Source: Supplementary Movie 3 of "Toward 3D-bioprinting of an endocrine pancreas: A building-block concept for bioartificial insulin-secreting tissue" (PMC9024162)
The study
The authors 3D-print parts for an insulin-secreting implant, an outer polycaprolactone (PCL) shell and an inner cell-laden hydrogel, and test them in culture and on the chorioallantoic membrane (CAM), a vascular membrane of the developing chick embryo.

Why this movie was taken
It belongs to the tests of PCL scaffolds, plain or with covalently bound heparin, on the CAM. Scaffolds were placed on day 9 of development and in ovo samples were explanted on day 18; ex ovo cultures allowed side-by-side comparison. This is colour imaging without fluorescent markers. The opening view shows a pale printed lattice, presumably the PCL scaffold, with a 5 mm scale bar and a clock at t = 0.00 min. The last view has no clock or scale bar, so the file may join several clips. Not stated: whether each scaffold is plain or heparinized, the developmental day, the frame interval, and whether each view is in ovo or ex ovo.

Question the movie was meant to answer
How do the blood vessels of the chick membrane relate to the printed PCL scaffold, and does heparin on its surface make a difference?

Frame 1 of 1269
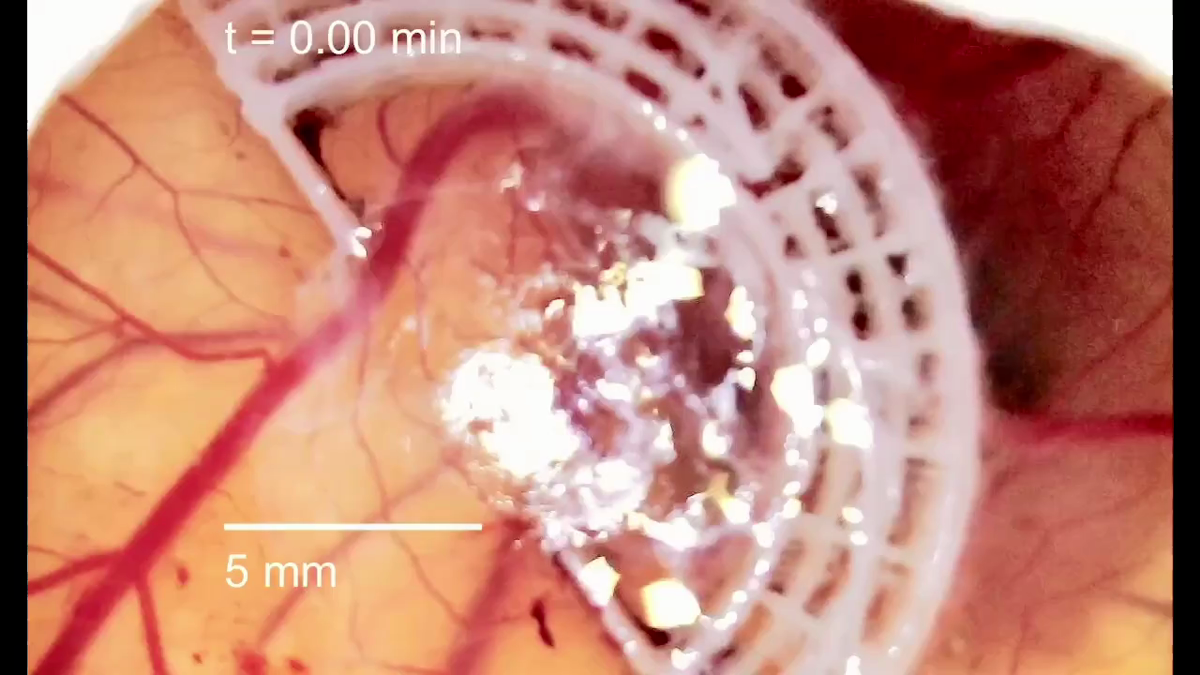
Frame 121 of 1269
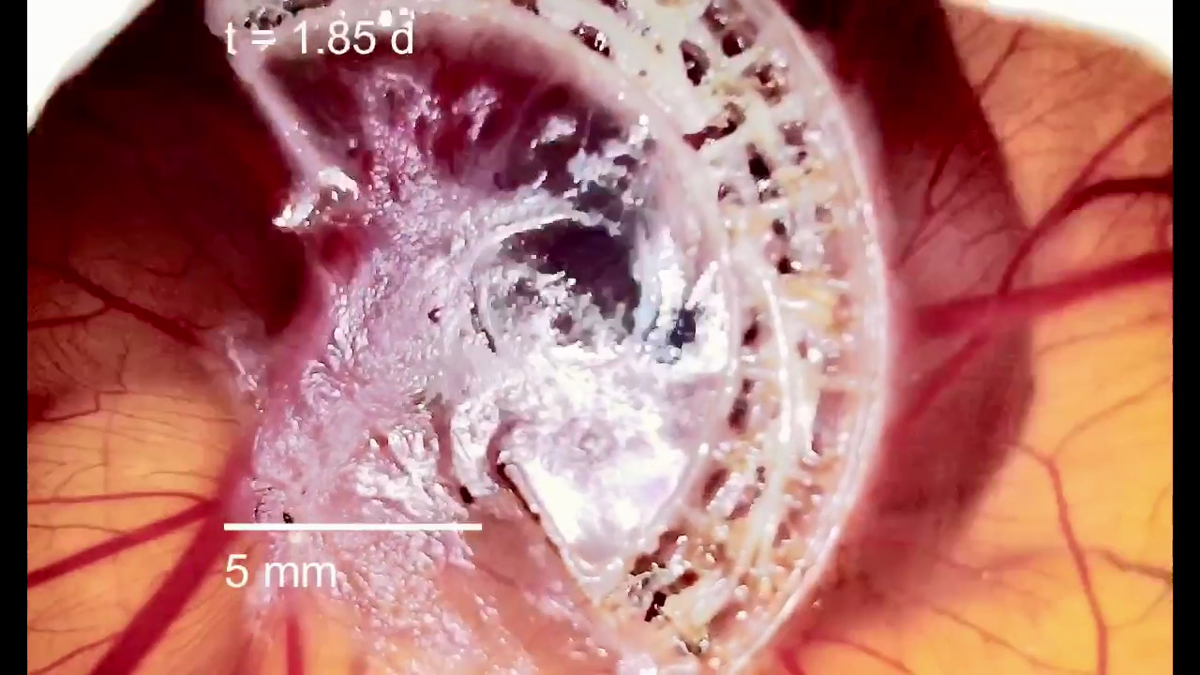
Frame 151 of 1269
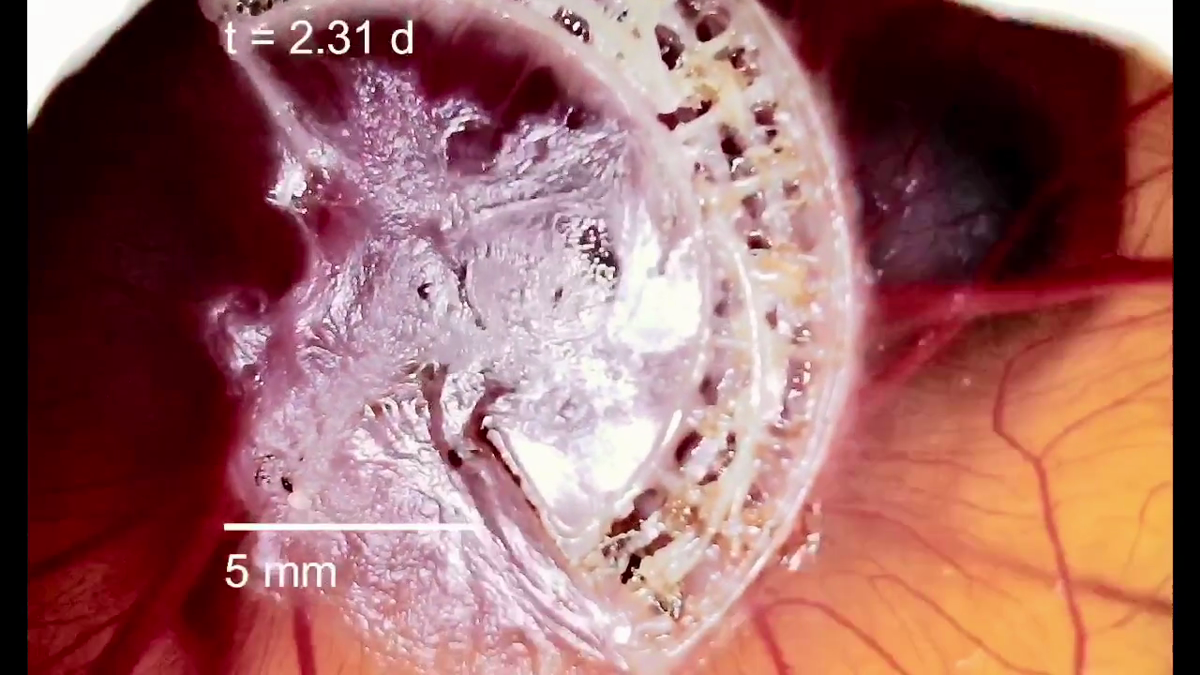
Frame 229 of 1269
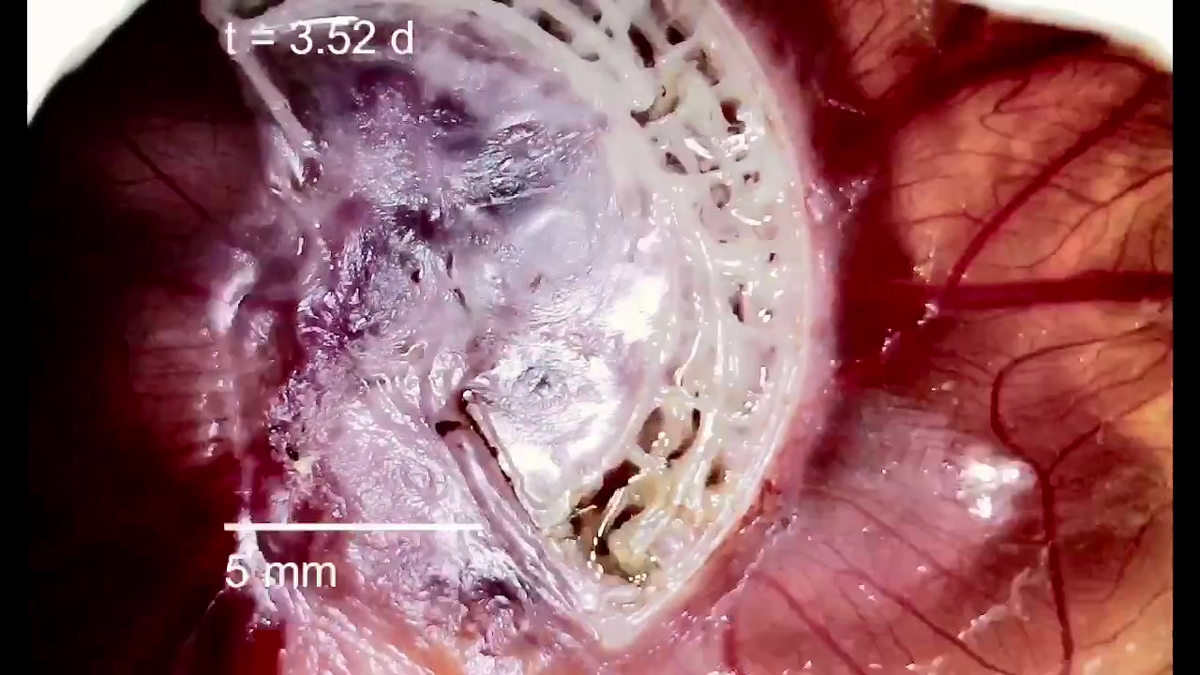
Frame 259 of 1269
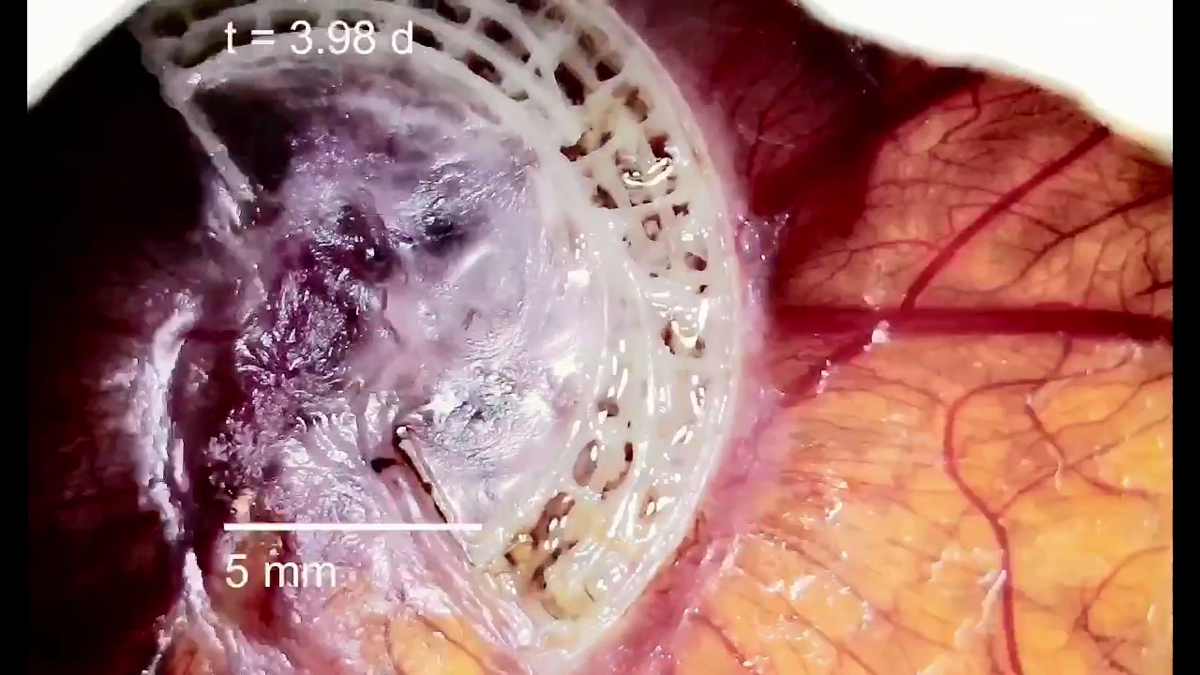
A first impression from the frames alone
The open scaffold's outline seems to shrink or close up, not only slide. Seen: from frame 1 to 466 the outer rim travels much farther toward the open side than the upper strut end does (roughly twice as far by eye on the contact sheets). The gap between the two free strut ends looks clearly narrower, and the rim's arc looks tighter. A rigid in-plane slide, as my notes assumed, would move every part equally. Inference: tissue bridging the opening may be contracting and drawing a flexible open PCL lattice inward, like wound contracture. Tilt, or sinking of the membrane away from the lens, would also shrink the outline; sinking would make the scale bar wrong for late frames. Either way, the 'more than 6 mm slide' in my summary is partly apparent and needs correcting.

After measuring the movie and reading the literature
Implant shrinks uniformly in view, not closing
In one week-long clip of one printed half-ring on a chick membrane, pores, arms and opening all look about a quarter smaller, which fits the implant moving away from the lens while sliding better than tissue squeezing it shut, although its depth was never measured.

Two gaps come first. The scaffold's depth was never measured, and the tissue control failed in 3 of 3 membrane patches. All evidence comes from one scaffold in one clip; 0 of 3 other movies shows a comparable view.

A printed polycaprolactone half-ring lies on the chick membrane for a week. The first reader saw its far rim travel twice as far as its free upper tip while the opening narrowed, and suspected that bridging tissue was drawing the arc shut, like a contracting wound.

The observation holds. By 6.99 days the rim moves about 345 px and the upper tip 172 px, and the gap between free tips falls from 356 to 269 px.

If the arc were bending shut, the opening would narrow while pores kept their spacing. Instead, the mid-arc lattice shrinks almost steadily to 0.72 and 0.70 along its two axes. Four of 4 landmarks fit one uniform scale with 3.7 px error, against 58.7 px for a rigid slide. The scale fit is within click error at all 5 later time points; a hinge producing the whole narrowing would leave 32.6 px.

The fit is not perfect. The gap dips to 0.971 of body scale at frame 217 and recovers to 1.004; relative to the pores it goes from 0.939 to 1.063. Pore and body scale end 6% apart, patch anisotropy reaches about 0.92, and the rim does not match the common shift exactly. Some tilt is likely. Closure below roughly 10% would be lost in landmark error.

The shell edges do not shrink with the scaffold, which argues against camera zoom, although the right edge makes one unexplained jump without a lasting step in lattice scale. Real polymer shrinkage would need loss of over half the volume. The Figure 4b explant, perhaps another specimen, has a band of about 4 mm, near the frame-1 value by eye.

I therefore favour, at about 78%, a nearly rigid implant receding from the lens, probably sinking, while sliding. The uniform scaling is seen; receding, sinking and their cause are inferred. If the bar is right at the start, late scaffold distances are under-read by about 1.3-1.4 times, and the slide is still about 6-7 mm.

The passages, figures and supplement text I could open do not discuss this; the supplement's own scaffold pictures could not be opened. A review already mentions scaffolds sinking in ex ovo cultures. This is a measurement caution, not new biology.

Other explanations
(a) Contracture as the main cause of the narrowing (about 4%). For: tissue covers the opening; the gap/pore ratio dips to 0.939 and gap/body to 0.971 at frame 217. Against: both recover; pores shrink as much as the gap; a pure hinge giving the observed gap would leave 32.6 px residual, far above click error. Sensitivity limit: a 5% closure would leave 6.8 px and a 10% closure 13.6 px, both within the click-error null (95th percentile 14.1), so up to roughly 10% is not excluded by residual alone.
(b) Tilt as the main cause (about 7%). For: median anisotropy 0.92-0.93 on days 4-5, inner wall faces come into view, pore and body scales differ by 6%, rim shift differs in y. Against: pure tilt shortens one axis, but both fell to 0.70-0.72. Tilt as an addition is likely.
(c) Real isotropic shrinkage of PCL (about 5%). For: image scale cannot separate it from receding. Against: a 24-29% linear loss means 55-65% of volume, implausible for solid PCL below its melting point (established knowledge). The Figure 4b explant band is about 4 mm, near the roughly 4 mm of frame 1 and unlike roughly 2.7 mm on the overlay bar at frame 454; these are eye readings and may be another specimen.
(d) Camera zoom, refocus or camera movement (about 6%). For: the unexplained one-interval jump of the right shell edge. Against: shell edges do not scale with the lattice, and the lattice scale falls gradually both before and after the jump.

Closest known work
Nearest: PMC7594486 (opened by keyword), a review of the CAM assay for bone materials. It notes that glass and cling-film ex ovo methods suffered from moving egg contents, sub-optimal depth and scaffolds 'sinking'. Same: sinking implants are a recognised nuisance. Differs: ex ovo, no time-lapse, no apparent scale change. What is left as new is only the size of the scale error in this one clip.
PMC11846936 (opened by keyword): hydrogel discs attach more strongly to the CAM after days of incubation. Same: membrane adheres to an implant. Differs: passages returned show no time-lapse or implant deformation.
PMC8074929 (opened by keyword): silk scaffolds induce spoke-wheel vessels and the CAM begins to cover a scaffold edge. Same: tissue covers the implant. Differs: passages returned show no scaffold contraction.
Seven searches returned no title or opening reporting closure of a PCL arc on the CAM.

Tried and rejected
Corner tracking on frames 1-145 kept 5 of 149 points, all near the overlay, and the script then crashed. The first affine chain failed after frame 217, where the scaffold jumps by tens of pixels; it was rerun outward from 217 with a wider search. The lower-lattice patch agrees with the mid-arc patch from frame 109 to 289 (within about 0.05 in relative scale), is 0.05 higher at frame 73, and disagrees strongly at frame 37 (1.33 against 1.17) and from 361 on, where its warps show overlay or tissue; those parts were discarded. Thus only one lattice patch covers the whole week. Tissue controls failed in 3 of 3 patches (lowest NCC 0.41-0.53, distorted affines). The lower tip in frame 1 is partly hidden by glare, and landmarks were not read blind or repeated. The Word supplement's pictures could not be opened.

